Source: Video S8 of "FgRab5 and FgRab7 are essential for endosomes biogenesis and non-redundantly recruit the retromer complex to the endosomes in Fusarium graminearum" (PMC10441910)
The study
The authors work with the wheat head blight fungus Fusarium graminearum. They ask how the retromer complex, which carries cargo proteins from endosomes back to the trans-Golgi network, relates to the fungus's Rab GTPases, small proteins that regulate membrane traffic. They image GFP-tagged retromer subunits in the wild type (PH-1) and in strains each lacking one Rab gene.

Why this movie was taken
It is one of a set of time-lapse movies of two retromer subunits (FgVps17 and FgVps35) in the wild type and in Rab deletion mutants. This one shows a living hypha of the ΔFgrab5B mutant, which lacks the Rab GTPase FgRab5B. Green is FgVps35-GFP, the central subunit of retromer's cargo-selective part. Single panel, green channel only; laser confocal microscopy, apparently in a single focal plane. 61 frames, about 1 s apart; the printed clock runs from 0 to about 59 s. Scale bar 10 µm.

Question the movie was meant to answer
How is FgVps35-GFP distributed inside a hypha lacking FgRab5B, and how does the signal behave over about a minute?

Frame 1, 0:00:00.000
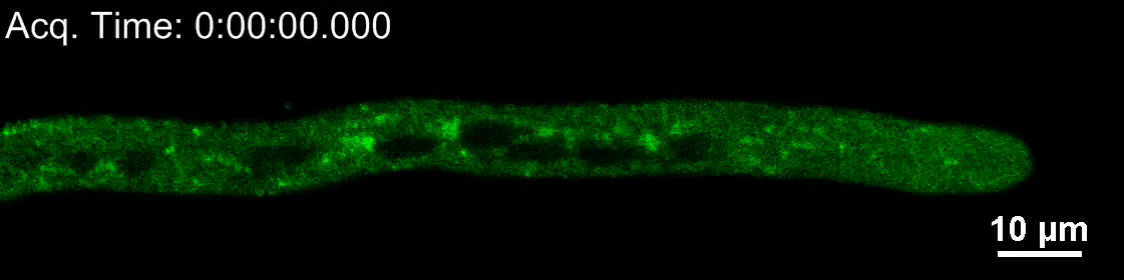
This Fusarium hypha grows from its apex and depends on membrane recycling: secretory and endocytic traffic deliver cargo receptors to endosomes, and retromer returns some of them to the trans-Golgi network. FgVps35 is the core of the cargo-selective part. It has no membrane anchor of its own, so it exchanges between the cytosol and endosomes. In yeast and animal cells, Rab5 promotes PI3P production, which helps bind the sorting nexins (including Vps17), while Rab7 recruits the Vps35 subcomplex; in the rice blast fungus, losing the Rab7 homologue disperses Vps35 into the cytoplasm (PMC7814966). F. graminearum has two Rab5 isoforms (PMC7418515), so losing FgRab5B tests whether this early endosomal Rab is needed to place FgVps35, perhaps indirectly through endosome maturation, or whether another Rab can stand in.

At the start, FgVps35-GFP occupies two pools. Much of it fills the cytoplasm as a fine-grained haze, nearly even in the apical dome apart from a small pair of puncta 9 to 10 µm behind the tip, while farther back it concentrates in scattered puncta and larger patches, probably endosomes or clusters of them. Some membrane association thus appears to persist without FgRab5B. The brightest patches sit against the ends of elongated compartments that exclude the protein, probably vacuoles, although nuclei would also look dark. In the paper's wild-type movie, sharp puncta crowd the hypha up to the tip, so the haze here looks greater than normal, though that is one hypha of each strain.

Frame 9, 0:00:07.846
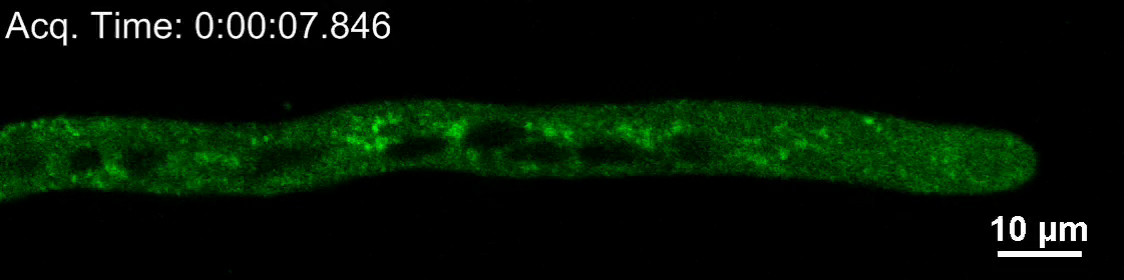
Without FgRab5B, the FgVps35-bearing membranes are still mobile and change shape within seconds. The large cluster beside a dark compartment stays with that compartment but reorganises: a compact patch at first, it opens into a V of linked bright parts by about 5 s, and by 7.8 s it is a looser group with a short curved segment above it. Endosomes jostling, tethering or being pulled by motors would produce this, as would tubules extending from them; one focal plane at this resolution cannot separate these, or show fission.

Some smaller puncta last long enough to follow. In the older hypha, one near the cell edge stays within about a micrometre from 2 to 6 s, then is gone a second later. At the cell edge nearly 20 µm behind the tip, a faint patch resolves by 5.9 s into two neighbouring spots, and the rearward one is brightest at 7.8 s; endosomes gathering there, local recruitment or a focus shift fits this better than arrival from afar.

The tip advances roughly half a micrometre, consistent with growth, and the main row of compartments moves forward with it. The persistent haze shows that a substantial FgVps35 pool remains apparently cytosolic, or on carriers too small to resolve.

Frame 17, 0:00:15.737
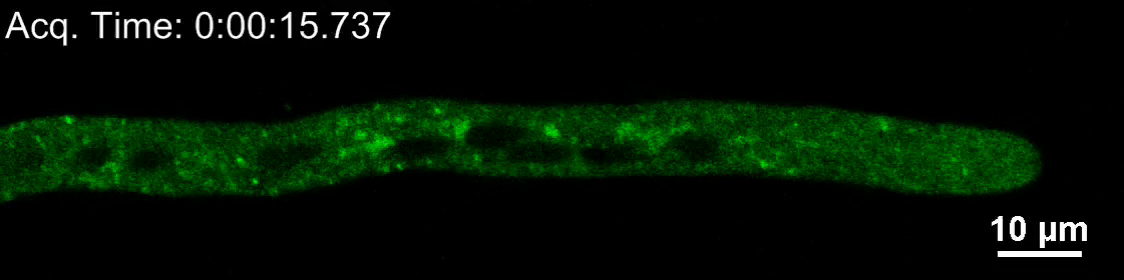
FgVps35-positive membranes keep returning to, or remaining held at, the same sites beside the dark compartments while their arrangement changes within seconds. At the large cluster, the curved upper segment is lost by about 11 s, while the remaining signal gathers at the compartment's end. By 15.7 s it forms a wedge there, with smaller patches set apart from it. A second compact patch becomes clear farther forward by about 12 s and persists between neighbouring compartments. Tethering to the compartments, or crowding into the cytoplasm between them, could keep endosomes there; protein exchange or focal drift could also alter their brightness.

The compartments themselves change outline and have now moved about a micrometre tipward, with their clusters, while the bends in the wall stay put. This fits mobile, pleomorphic vacuoles, but does not rule out nuclei.

The tip gains roughly another half micrometre, so growth continues. Of the two spots at the subapical cell edge, the rearward one fades by about 11 s while the forward one holds its place, so that structure is slow or tethered. A single punctum flashes about 10 µm behind the tip at 11 s in otherwise diffuse cytoplasm. FgVps35's two pools persist without obvious net redistribution.

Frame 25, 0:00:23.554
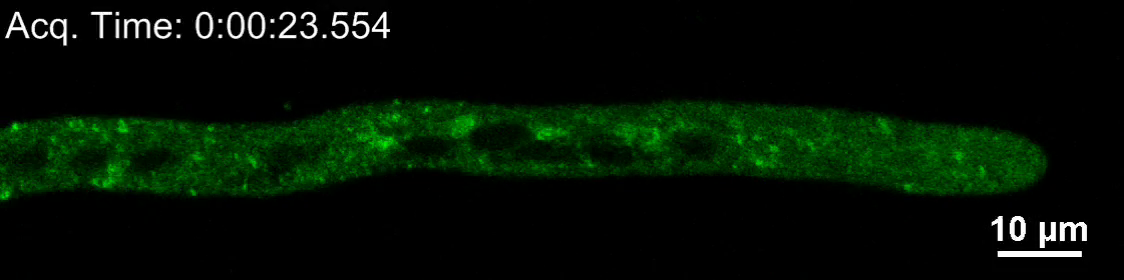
FgVps35-positive membranes now show both docking and directed transport. In the older hypha, a bright spot that has rested at the cell edge since about 15 s sets off along the edge toward the tip, covering some 3.5 µm between 19.6 and 22.6 s and reaching about 1.5 µm/s. A smooth run at this speed suggests a motor on a microtubule; early endosomes in other filamentous fungi run both ways along such tracks (PMC5693997). Its identity is lost among other spots by 23.6 s.

The large cluster's separate patches blend by about 17 s into a broad, granular mass that is loosest at 19 to 21 s, then condense again at the compartment's end by 22.6 s. This favours a persistent docking or crowding site over one-way dispersal, although small focus shifts could contribute. In the older hypha, signal also gathers between two neighbouring compartments.

Other structures are slow. The subapical edge spot persists, and a second appears at the opposite edge by 21.6 s. Nearer the apex, one punctum lingers about 10 µm behind the tip from 18.6 s; another advances nearly 2 µm by 17.7 s and then stays roughly 8 µm behind it. The forward cytoplasm is therefore not free of FgVps35 structures. The tip gains somewhat under a micrometre.

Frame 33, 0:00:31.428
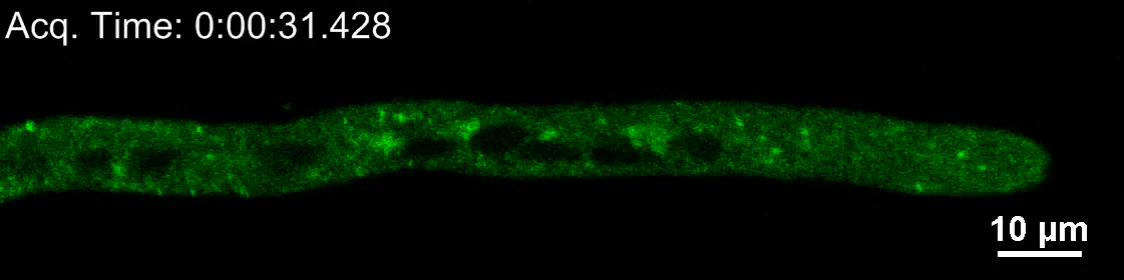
FgVps35-positive membranes keep rebuilding at the same sites rather than dispersing. At the end of the rearmost compartment in the main row, the cluster stays bright throughout, changing outline as small neighbouring patches come and go. The patch between the two most forward compartments spreads from a few bright grains into a broader mass that partly fills the gap by about 30 to 31 s. More endosomes gathering there, or local FgVps35 recruitment, could explain this. In the older hypha, the group between neighbouring compartments shrinks, so such gatherings can be temporary.

Directed movement also runs away from the tip: from 29.5 s a spot in the older hypha travels rearward near the cell edge, about 2.7 µm in two seconds. FgVps35 carriers therefore still move in both directions without FgRab5B, probably on microtubules.

Ahead of the compartments, FgVps35 stands out in several compact puncta by the end. The punctum about 10 µm behind the tip and the one 2 to 3 µm ahead of it come and go in brightness with little displacement, supporting a slow or tethered class of endosome. The older subapical edge spot loosens and nearly fades by 31 s, while the one at the opposite edge stays sharp and shifts about a micrometre forward. The tip gains a fraction of a micrometre.

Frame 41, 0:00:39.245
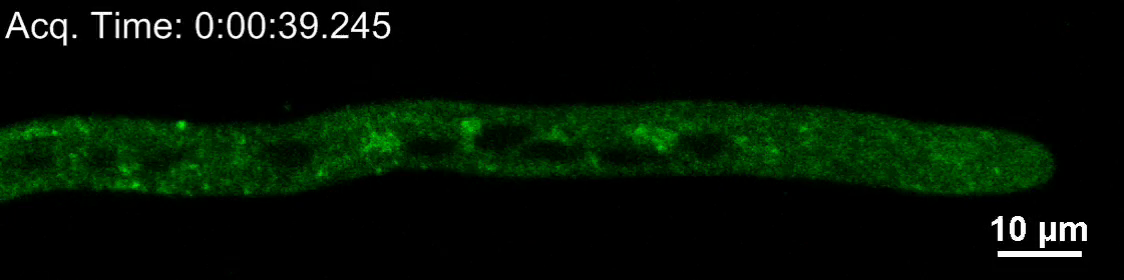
FgVps35-positive membranes continue to cluster beside the dark compartments, while isolated ones differ widely in lifetime. The spot travelling rearward in the older hypha covers another 2 µm by about 34 s, then stops at the cell edge and flares there at 38 to 39 s. A carrier that runs, pauses and gains signal could be fusing with others or recruiting FgVps35, although focus could add to the flare.

Near the tip, the slow punctum breaks up into a diffuse patch by about 36 s and is gone by 38 s, and the neighbouring edge spot dims. The apex is not left empty: a new punctum appears about 7 µm behind the tip at 38 s. Ahead of the foremost compartment, most puncta fade, but one stays in place for the whole interval and is brightest at 35 to 37 s.

Farther back in the older hypha, another compact edge spot elongates, then appears as neighbouring spots and finally a short streak along the cell edge. This could be an endosome extending a tubule or several carriers lining up, perhaps along a microtubule. The group beside a nearby compartment spreads toward the opposite edge.

The main clusters persist and the tip gains roughly half a micrometre, so remodelling and growth continue.

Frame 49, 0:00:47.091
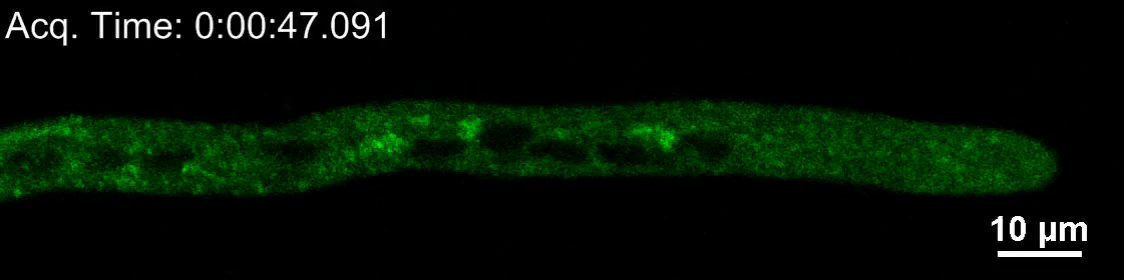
FgVps35 in the ΔFgrab5B hypha now shows a contrast in lifetime: its three main clusters beside the dark compartments last, while many membranes outside them come and go within seconds. The rear cluster loosens at about 42 s, then broadens into a granular band at the same compartment end. The forward cluster rounds up at about 40 s and later becomes irregular without leaving its gap. Local regrouping of docked or crowded endosomes, with FgVps35 perhaps exchanging on and off them, fits this better than one stable membrane.

Elsewhere, a small patch appears near the cell edge above the rearmost main-row compartment at about 42 s and remains, dimmer. The older hypha's bright edge spot reverses, moves about 1.5 µm tipward and is lost by 42 s, and a compact group between two compartments there disperses by 47 s.

The long-lived punctum ahead of the foremost compartment disappears after 42 s; a second second later another becomes visible several micrometres nearer the tip and stays in place, dimming. The apical punctum remains 6 to 7 µm behind the tip until about 42 s, then fades, leaving mostly haze; release into the cytosol or movement out of focus could explain this.

The tip gains a few tenths of a micrometre, so growth continues.

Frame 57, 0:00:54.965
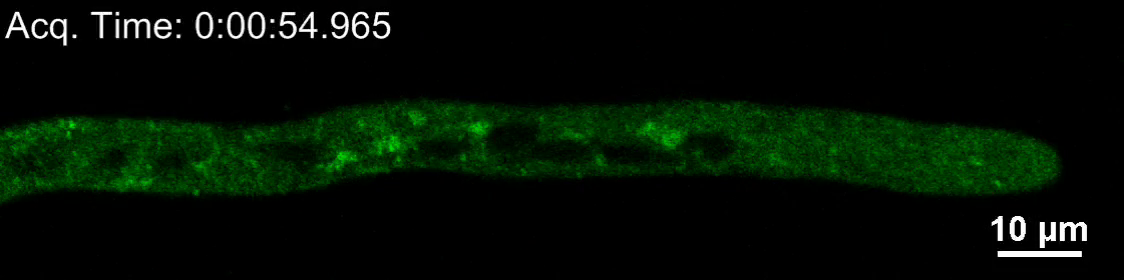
FgVps35-positive membranes build a further gathering site while the established ones persist. Just behind the rear cluster, a small patch separates from its loose margin at about 48 s, stretches by 52 s, then brightens and enlarges by 54 to 55 s, moving less than a micrometre. It ends in the cytoplasm between the cluster and the next dark compartment back. Endosomes shed from the cluster or arriving from elsewhere, or FgVps35 loading onto membranes already there, could each enlarge it; the nearly fixed position argues against one long-range carrier.

The weaker patch near the cell edge above the rearmost main-row compartment also becomes compact. In the older hypha, signal now gathers at the forward end of a compartment that previously had little there, next to the group that dispersed, so these sites can shift from one compartment end to another.

The apical dome again shows discrete puncta, from about 50 s and clearest at 51 to 54 s, at about the same distance behind the tip as the earlier ones. FgVps35 structures therefore recur there without FgRab5B, although passage through focus may explain their timing. The tip gains a few tenths of a micrometre.

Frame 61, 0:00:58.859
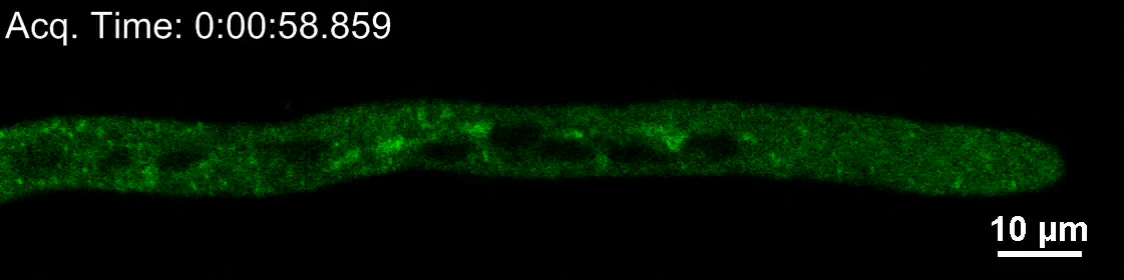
FgVps35-positive membranes at the newest gathering site, just behind the rear cluster, loosen almost as quickly as they assembled. The compact patch spreads at about 56 s, breaks into faint grains by 57 s, partly regathers at 58 s and ends as a weaker oblique band, so this site is less stable than its enlargement suggested. Endosomes scattering, FgVps35 release or a small focal shift could each explain this. The rear cluster and the forward wedge change outline but stay with their compartments, consistent with longer-lived docking or crowding.

In the apical dome, two puncta sharpen again at about 56 s, so their earlier dimming was not final. One then fades; the other, if it is the same structure, shifts a little over a micrometre tipward in one second, then weakens.

The tip gains a few tenths of a micrometre. Across the minute, FgVps35 keeps both pools without FgRab5B, so this Rab is not strictly required for discrete FgVps35 structures. Far fewer of them stand out here than in the paper's wild-type hypha, which suggests weaker membrane recruitment, but one hypha of each strain does not prove it, and cargo recycling was not tested.

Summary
Retromer cycles between cytosol and endosomes, where its FgVps35 subunit helps select receptors for return to the trans-Golgi network. In this growing hypha lacking FgRab5B, FgVps35-GFP keeps two pools throughout: a substantial cytoplasmic haze, and puncta or clusters that are probably endosomal. The main clusters sit beside dark compartments, probably vacuoles or nuclei, and rearrange within seconds. One loosens at about 19 to 21 s and condenses by 22.6 s; a forward patch broadens by 31 s; a new gathering enlarges at 54 to 55 s and breaks up by 57 s. Isolated puncta vary: some flash for a second or two, others stay in place for 10 s or more. In the older hypha, single carriers run along the cell edge at 1 to 1.5 µm/s, one tipward (19.6 to 22.6 s) and one rearward (29.5 to 34 s). The apical dome stays mostly diffuse, usually with only one or two faint or intermittent puncta.

The tip advances about 3.6 µm. Compartments and clusters travel about 3 to 4 µm tipward along the main row, while the bends in the lateral wall barely shift.

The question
The movie answers the question largely. Without FgRab5B, FgVps35-GFP forms puncta and clusters within a persistent cytoplasmic haze (0, 15.7, 31.4, 47.1 and 58.9 s). Clusters beside the compartments last the minute while changing shape, and none accumulates lastingly at the apex. FgRab5B is therefore not strictly required for discrete FgVps35 structures, or for their movement in either direction. Overall signal falls steadily by about 18%, probably bleaching.

Compared with the paper's other FgVps35 movies, this hypha is intermediate. At matched resolution, the wild type shows about 42 to 46 distinct puncta per 100 µm² of hypha, this mutant about 8 to 11, ΔFgrab5A about 11 to 14, and ΔFgrab7 only about 1, with nearly even cytoplasmic signal. Loss of FgRab5B thus goes with fewer distinct structures and more haze, but less severely than loss of FgRab7, in line with Rab7 recruiting Vps35 in the rice blast fungus (PMC7814966). With one hypha per strain and one focal plane each, this is suggestive only. The movie cannot identify the membranes, test cargo recycling, or separate disappearance from loss of focus.

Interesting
1. Dark compartments and their FgVps35 clusters move forward together at nearly the tip's pace. Bulk cytoplasmic flow or motor transport could maintain their distance from the apex; tipward streaming correlates with hyphal extension in Trichoderma (PMC12069525). I am fairly sure of the movement, not the cause. Track vacuole and nuclear markers with inert particles, then disrupt microtubules or alter turgor.

2. Clusters rebuild repeatedly beside particular compartments. If these are vacuoles, the clusters could mark contact or sorting sites for late endosomes; if nuclei, simple crowding is possible. I am confident of the recurrence, unsure of its meaning. Two-colour imaging with vacuole, nuclear and FgRab7 markers would help, and photobleaching would test protein exchange.

3. The apical dome is mostly haze here, whereas puncta crowd it in the wild-type movie; the ΔFgrab5A dome is also hazy. Both Rab5 proteins may help load FgVps35 on young endosomes near the tip, while older ones deeper in the hypha still bind it through FgRab7. This is a guess. Counting apical puncta in many hyphae, with early and late endosome markers, would test it.

